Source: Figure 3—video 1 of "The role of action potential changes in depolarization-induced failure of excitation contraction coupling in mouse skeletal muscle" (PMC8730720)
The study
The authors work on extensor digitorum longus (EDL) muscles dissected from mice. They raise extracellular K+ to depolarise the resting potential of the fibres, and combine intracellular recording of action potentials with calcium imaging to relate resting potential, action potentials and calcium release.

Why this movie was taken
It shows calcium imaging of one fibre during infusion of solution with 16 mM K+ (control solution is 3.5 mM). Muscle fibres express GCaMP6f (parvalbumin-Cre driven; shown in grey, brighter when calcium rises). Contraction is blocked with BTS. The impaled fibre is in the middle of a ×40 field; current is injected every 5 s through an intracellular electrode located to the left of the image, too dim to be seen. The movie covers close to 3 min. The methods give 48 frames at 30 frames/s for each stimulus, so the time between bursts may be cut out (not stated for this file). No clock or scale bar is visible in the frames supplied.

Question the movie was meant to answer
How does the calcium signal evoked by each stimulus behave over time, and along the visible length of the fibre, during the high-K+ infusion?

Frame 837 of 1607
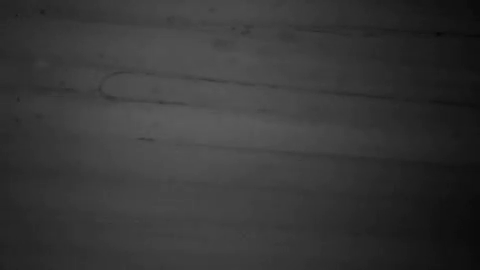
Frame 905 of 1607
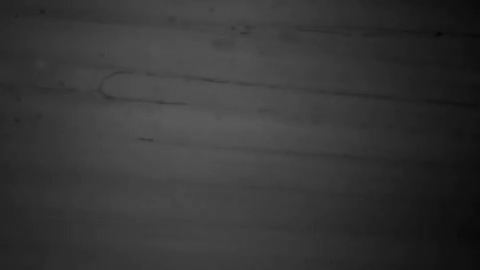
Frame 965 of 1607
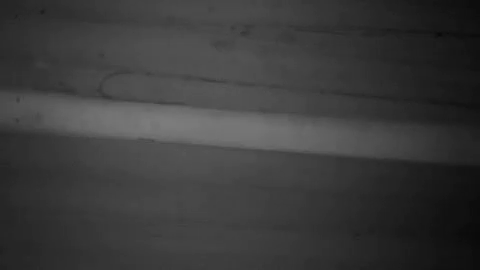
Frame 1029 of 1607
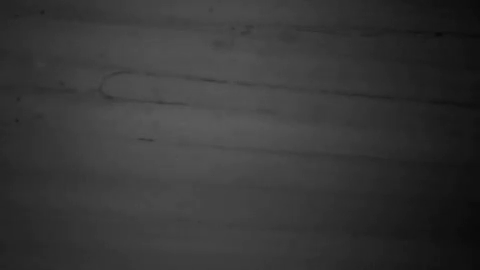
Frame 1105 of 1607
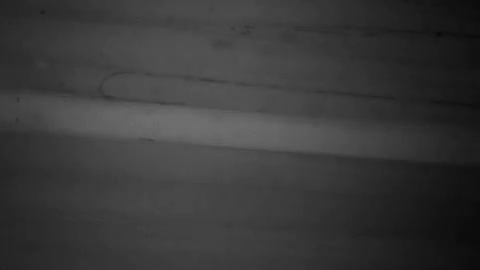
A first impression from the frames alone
Calcium release fails from the far end first, within one microscope field. The frames show end-to-end responses early (361, 688). By 1192-1284 the far part of the fibre is clearly weaker, and by 1330 it is almost dark while the nearer half still lights. My notes put the far end at about 45% of its early release at 1237 and 10% at 1330, against 70% and 50% near the electrode. Resting light at the far end did not change, so dim illumination is not the cause. A propagated spike should normally look the same across so short a length. Inference: sodium channel inactivation makes the spike decremental, so voltage at the impalement site would overestimate excitation elsewhere. Uneven K+ arrival or uneven channel density could give the same pattern.

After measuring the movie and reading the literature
Calcium signal fails far from the electrode first
In one muscle fibre depolarised by high potassium, the calcium flash disappears first at the end far from the stimulating electrode and the lit part shrinks back towards the electrode, as the movie's own published legend says.

What cannot be tested comes first. The movie is one fibre with no companion movie, no voltage trace, no far electrode and no reversal of electrode or flow. It can show where calcium release fails, not why.

Where it fails is clear. When potassium outside the fibre is raised, the far end goes dark before the end near the electrode. I straightened the fibre, subtracted the light before each of 34 stimuli and compared each response with early ones at the same position. In the first 12 stimuli far and near agree to 1%. From stimulus 13 to 33 the far/near ratio is below every early value in 20 of 21 stimuli. It reaches 0.63 at frame 1240, 0.23 at 1333 and 0.09 at 1471, and the edge of the responding zone retreats towards the electrode. Resting light at the far end is flat, drift is half a pixel or less and nothing saturates.

Some results go against a tidy story. Only every third frame is available, and the sampling phase changes at stimulus 15, just where the divergence becomes clear. Absolute amplitudes across that point are unsafe, and I withdraw my earlier claim about them. Within one phase, however, the ratio falls steadily from 0.96 to 0.72 over stimuli 15-26. Near and middle stay similar until about stimulus 28, so the loss is confined to the right until late.

The likely cause, about 80%, is a spike that shrinks as it travels. The evidence is the paper's, in other fibres: with an electrode 1.6 mm away, spike and calcium fail together (Fig 4); with both electrodes near the stimulus, small local spikes release calcium only nearby (Fig 5); a longer current pulse restores release (Fig 6). Sodium channel inactivation is the authors' hypothesis. Against a pure distance effect, 3 of 3 plotted fibres stimulated mid-fibre lose one side before the other (my reading by eye). Uneven potassium or excitability therefore remains possible, at least as a contributor.

The finding is not new. The legend of this movie says release first fails on the right, furthest from the electrode, and that the flashing region shrinks to the electrode's vicinity. The paper plots the effect in Fig 4-6 and ran the two-electrode test. All six figures and the reporting form were opened. The nearest independent paper I opened reports local, non-propagated release when sodium current is removed (PMC4743112). What is left is a slow divergence before collapse in one fibre, of uncertain cause and onset.

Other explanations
1) Uneven K+ arrival or uneven excitability along the fibre: for, the lopsided loss in 3 of 3 mid-fibre examples. Against, loss runs rightward in Fig 4D,F and leftward in 5B,D and 6B, away from the electrode each time (different fibres; common orientation of images unknown). Not excluded; about 15% as main cause, more likely as a contributor. Deciding test (same-fibre reversal of electrode and flow) not available. 2) Passive current spread: against, early responses are uniform and the 0.2 ms pulse gave no deflection at 1.6 mm, a longer distance than this field may cover; it may shape the last few profiles; about 4%. 3) Release or t-tubule failure at the far end with a full-sized spike: against, the far spike itself is small in Fig 4, but not measured in this fibre, and the authors say t-tubule propagation was not measured; under 5%. 4) Optics, drift, bleaching, saturation or frame skipping: flat far baseline, drift at most 0.5 px, and same result in four time windows; under 1% for the order of failure.

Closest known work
PMC8730720 (source; opened): same movie, same observation, same explanation, and the two-electrode test the reader asked for. Left as new: only a per-stimulus x40 profile, showing a slow divergence before the collapse; no same-fibre reversal exists in either. Nearest independent paper opened: PMC4743112: mouse fibres in TTX or Na+-free solution lose whole-fibre calcium transients and keep local non-propagated ones; differs by field stimulation, rhod-2 and no K+ depolarisation. PMC7325937 (opened in passages): conductance rise and failure of excitation/propagation in repeatedly firing fibres; no calcium profile. Riisager 2014 and Banks 2018 are cited by the source for conduction failure and non-propagating release; not opened.

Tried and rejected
Withdrawn: the statement that near release is 'at or above its early level' while the far end lags, because amplitudes step at stimulus 15 together with the sampling phase; and an exact onset at frame 682. Rejected as biology: alternating large and small peaks, and a mid-field bulge of up to 9% at stimuli 16-26 that differs between alternate stimuli and also appears at stimulus 3 (6%); I attribute these to frame skipping or compression without proving it. The band below the fibre responds by about 1 grey level, probably spread light. Dim illumination, bleaching and drift do not explain the change. Four literature searches found no closer independent paper than PMC4743112; the search covers titles and abstracts only.

